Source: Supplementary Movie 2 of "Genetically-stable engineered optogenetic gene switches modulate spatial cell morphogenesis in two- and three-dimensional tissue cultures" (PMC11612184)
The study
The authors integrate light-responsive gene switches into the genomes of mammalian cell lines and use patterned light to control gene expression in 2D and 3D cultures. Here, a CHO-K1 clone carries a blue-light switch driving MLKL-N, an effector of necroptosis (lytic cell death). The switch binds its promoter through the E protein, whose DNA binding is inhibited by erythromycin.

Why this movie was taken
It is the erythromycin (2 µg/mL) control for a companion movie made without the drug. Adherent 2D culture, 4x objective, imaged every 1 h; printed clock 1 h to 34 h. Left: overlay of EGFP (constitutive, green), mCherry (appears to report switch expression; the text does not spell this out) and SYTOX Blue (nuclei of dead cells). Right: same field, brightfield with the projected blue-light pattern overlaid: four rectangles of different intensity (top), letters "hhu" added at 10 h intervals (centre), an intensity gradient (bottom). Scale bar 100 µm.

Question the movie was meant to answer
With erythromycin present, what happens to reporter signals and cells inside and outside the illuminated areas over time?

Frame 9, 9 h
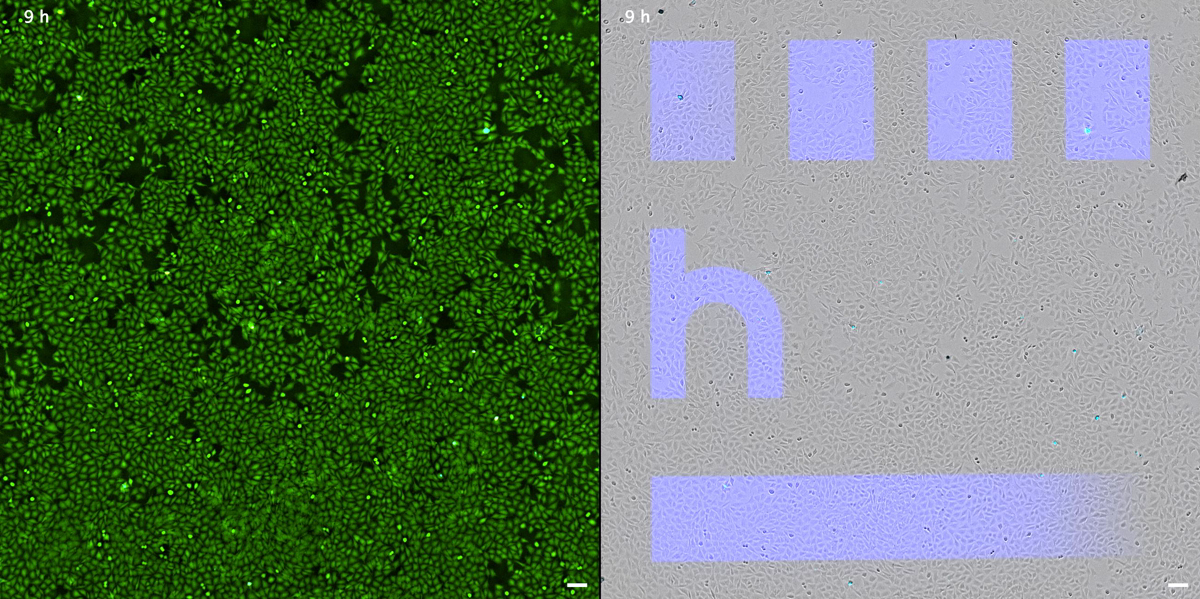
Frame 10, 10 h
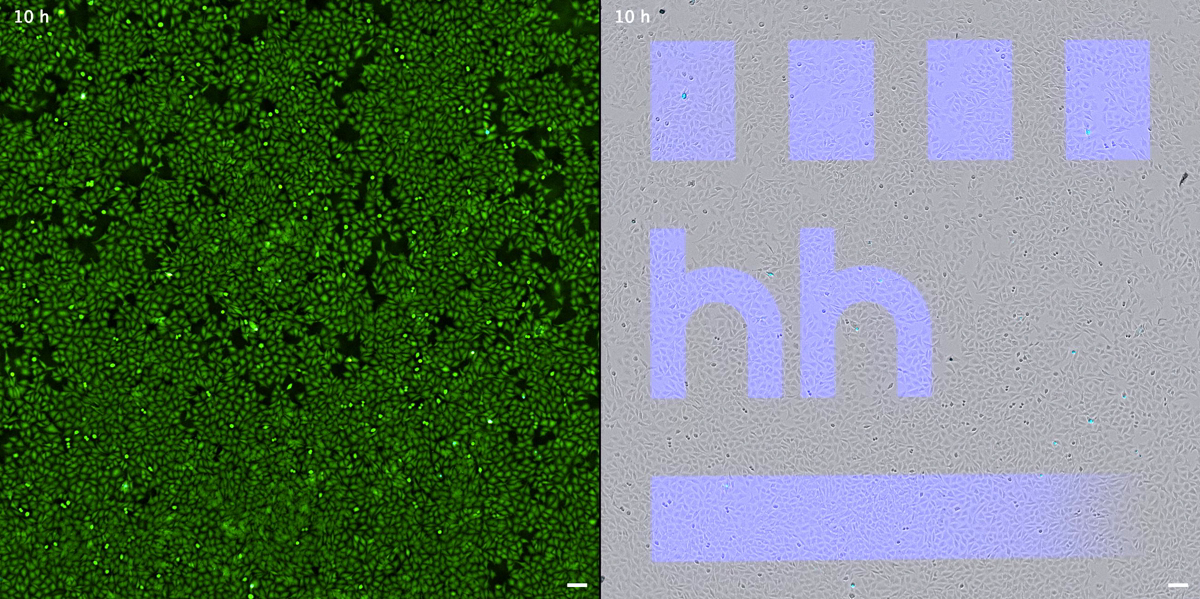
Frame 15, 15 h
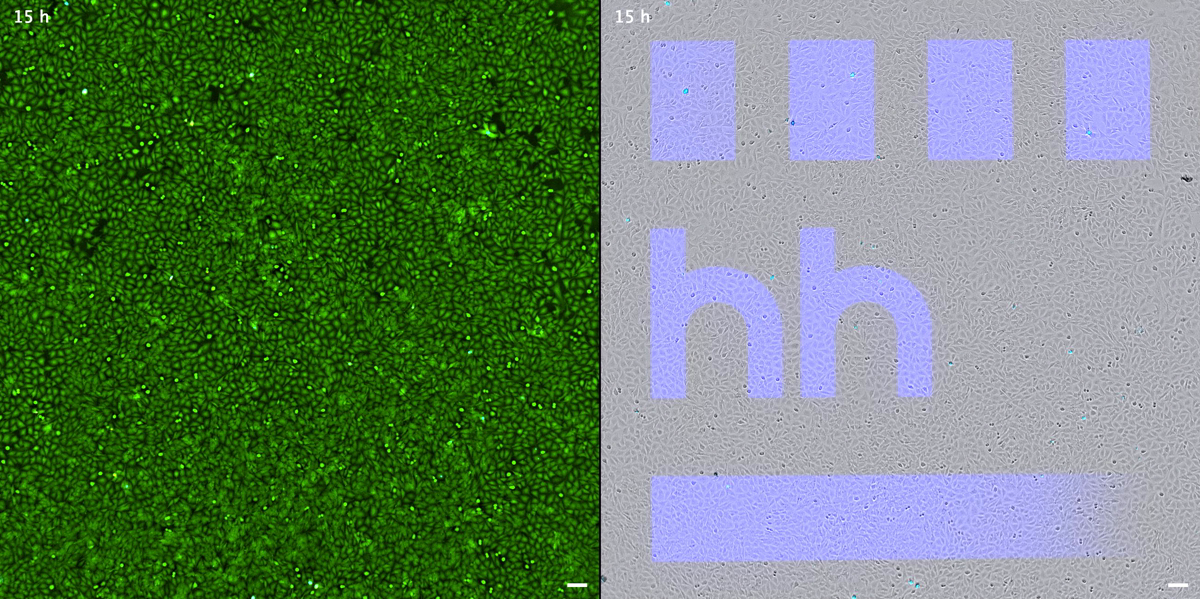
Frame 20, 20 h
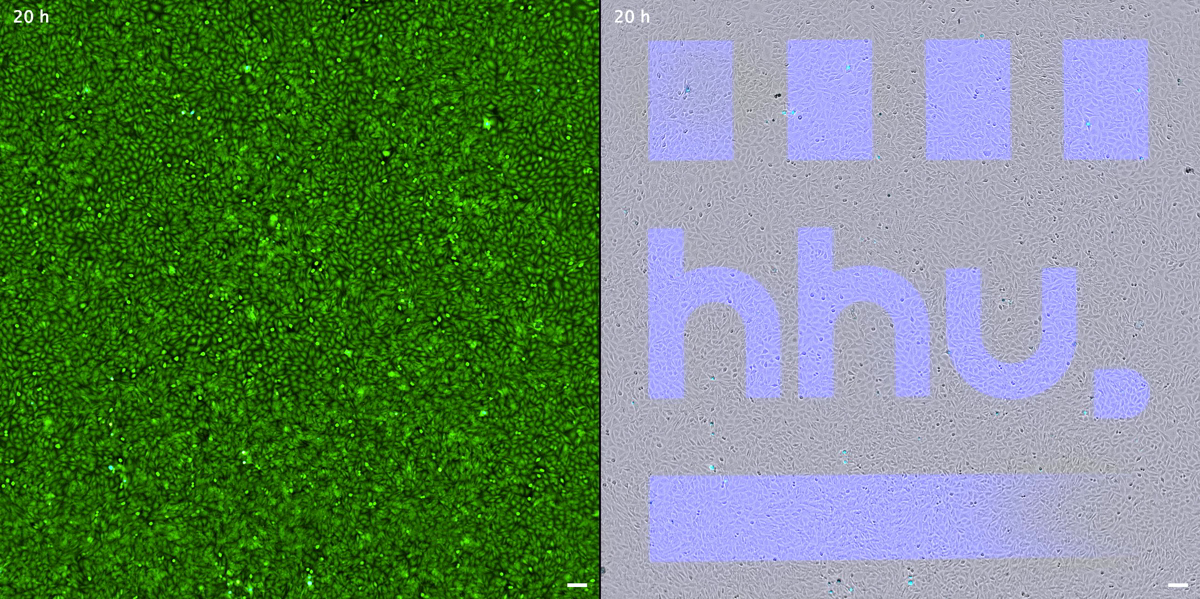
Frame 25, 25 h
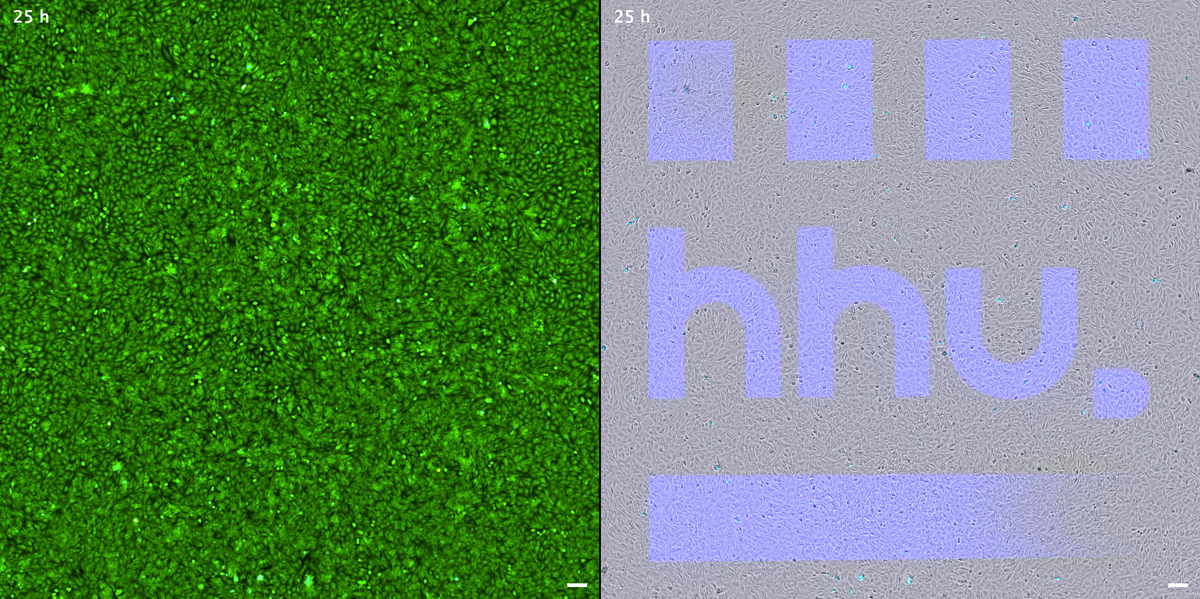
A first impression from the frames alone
Background death looks two-step: rounded dark bodies exclude SYTOX for hours, then turn positive. In the close-ups a dark compact body appears beside the second h's later right leg at about 8 h. It stays in place without evident SYTOX to about 14 h and carries signal at about 15-19 h. A second body above the gradient bar is dark and fixed from about 20 to 30 h, and SYTOX signal sits at its position at 31 h. The notes describe the same order in the first rectangle. Apoptotic cells without phagocytes commonly round up first and lose membrane integrity later (secondary necrosis). MLKL-N lysis would be expected to bring SYTOX entry close to the shape change. The residual death may therefore be a different route, which would be stronger evidence that the switch is off than counting deaths. This route is inferred, and identity across hourly frames rests on position.

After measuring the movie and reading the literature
Slow dye uptake does not mark another death
A few background dying cells do turn dark and compact hours before the death dye becomes bright, but most are already faintly stained, and cells killed on purpose by the light switch show a similar delay of hours, so the delay cannot reveal a different kind of death.

Tests that came out against the claim or cannot be run come first. The idea needs three things: bodies that exclude SYTOX for hours, an absent or shorter delay in switch-driven deaths, and a marker of death route. The first holds strictly in 1 of 83 deduplicated objects. The second fails. The third cannot be run: the movie has no caspase or annexin signal, and only compressed 8-bit overlays are available.

What is seen: 9 of 83 background deaths show a dark body for three or more hourly frames before bright SYTOX; the median is one frame. Of the three named bodies, one fits in part. The body beside the second h is compact and dark from 7-8 h and bright from 14 h, but faintly cyan throughout the wait. The body above the gradient bar already carries signal at 19 h, and a cyan body at the bar edge at 16-18 h is continuous with it. The object in the first rectangle is an angular cell until 8 h; collapse and bright SYTOX arrive together at 9 h.

In the companion movie, cells killed by the switch do the same. Followed forward, newly dark, mCherry-positive lit bodies reach bright SYTOX after a median of 4 h (396 of 496 took at least 3 h); isolated ones after 5 h (41 of 49). Without tracking, 1 of 10 such bodies is SYTOX-bright at 4 h, 110 of 202 at 10 h and 279 of 353 at 14 h, while most of the rest are faint. The paper reports this order and a delay of about 4 h. My earlier backward tracking of the companion is withdrawn, because shifted positions gave long delays in 45% of cases. I also withdraw any comparison of speed between the two movies.

A delay shared by MLKL-N deaths cannot separate apoptosis from MLKL-N lysis, nor strengthen the case that the switch is off. The cause of background death is untested. Apoptosis with secondary necrosis is plausible and ordinary. Leak in single cells is open: some bodies turn yellow, but green is clipped and red does not clearly rise first. Red falls as SYTOX rises in 12 of 14 long control tracks, but in only 386 of 1,056 companion tracks, so late protein loss is not claimed as a rule.

The literature agrees: necroptotic cells can expose phosphatidylserine before dye entry, ESCRT-III delays MLKL rupture, and SYTOX Blue staining in secondary necrosis depends on gasdermin E. What is left as new is a small count of an ordinary event.

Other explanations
1. Background deaths are apoptosis then secondary necrosis, and the delay shows it. For: compact shape; no clear rise in red before darkening (median R/G 0.51, 0.50, 0.52 at -3 to -1 h, random 0.51; companion 0.51, 0.54, 0.65). Against: the delay is shared by switch deaths; no caspase or annexin marker. Apoptosis itself plausible (0.5); delay as evidence for it 0.04.
2. Switch leak kills some control cells. For: MLKL-N is linked to mCherry; A and B turn yellow in the dark phase. Against: green is clipped there, red rise is small, red excess is not higher in lit areas (median 60 lit, 78 unlit). About 0.15; open for individual cells.
3. Dark brightfield or defocus hides SYTOX. For: faint teal looks black on the right panel. Against as sole cause: the left panel also shows intermediate blue for A. About 0.2.
4. Debris later covered by a second dead cell. Against: gradual signal at a fixed position for A; identity across hours rests on position. About 0.1.

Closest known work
Nearest: PMC11612184 (source, opened): same shape-change-to-SYTOX delay for switch-driven death. Left over: the delay in 9 of 83 background deaths under erythromycin, a small count of an ordinary event.
PMC8289853 (opened): in apoptosis-driven secondary necrosis SYTOX Blue staining lags 7-AAD when GSDME is absent; different cells and trigger.
PMC5501695 (opened): necroptotic cells expose phosphatidylserine before losing integrity, so two steps are not specific to apoptosis; shorter interval, other cells.
PMC9622947 (opened, review): ESCRT-III delays MLKL-driven rupture.
PMC9709077 (opened): light-activated MLKL causes rounding then permeabilisation, within 30 min above an expression threshold; faster, no transcription step.
PMC8720079, PMC6288192 (abstracts only): GSDME and secondary necrosis.

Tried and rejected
Backward tracking in the companion: rejected after the shifted-position control (45% chance); replaced by forward tracking and object counts. Loss of red as a general sign of late membrane opening: falls in 12 of 14 long control tracks (duplicates included) but only 386 of 1,056 companion tracks, median +2.5, so not kept as a general claim; the companion tracks share the backtracking fault. Claim that background deaths are quicker than switch deaths: withdrawn. Switch leak from red signal: inconclusive, green clipped. A body at x1157 y553 was checked first and is not the one described. A check crashed; a check replaced it. First peer-review search found no match; other words did.

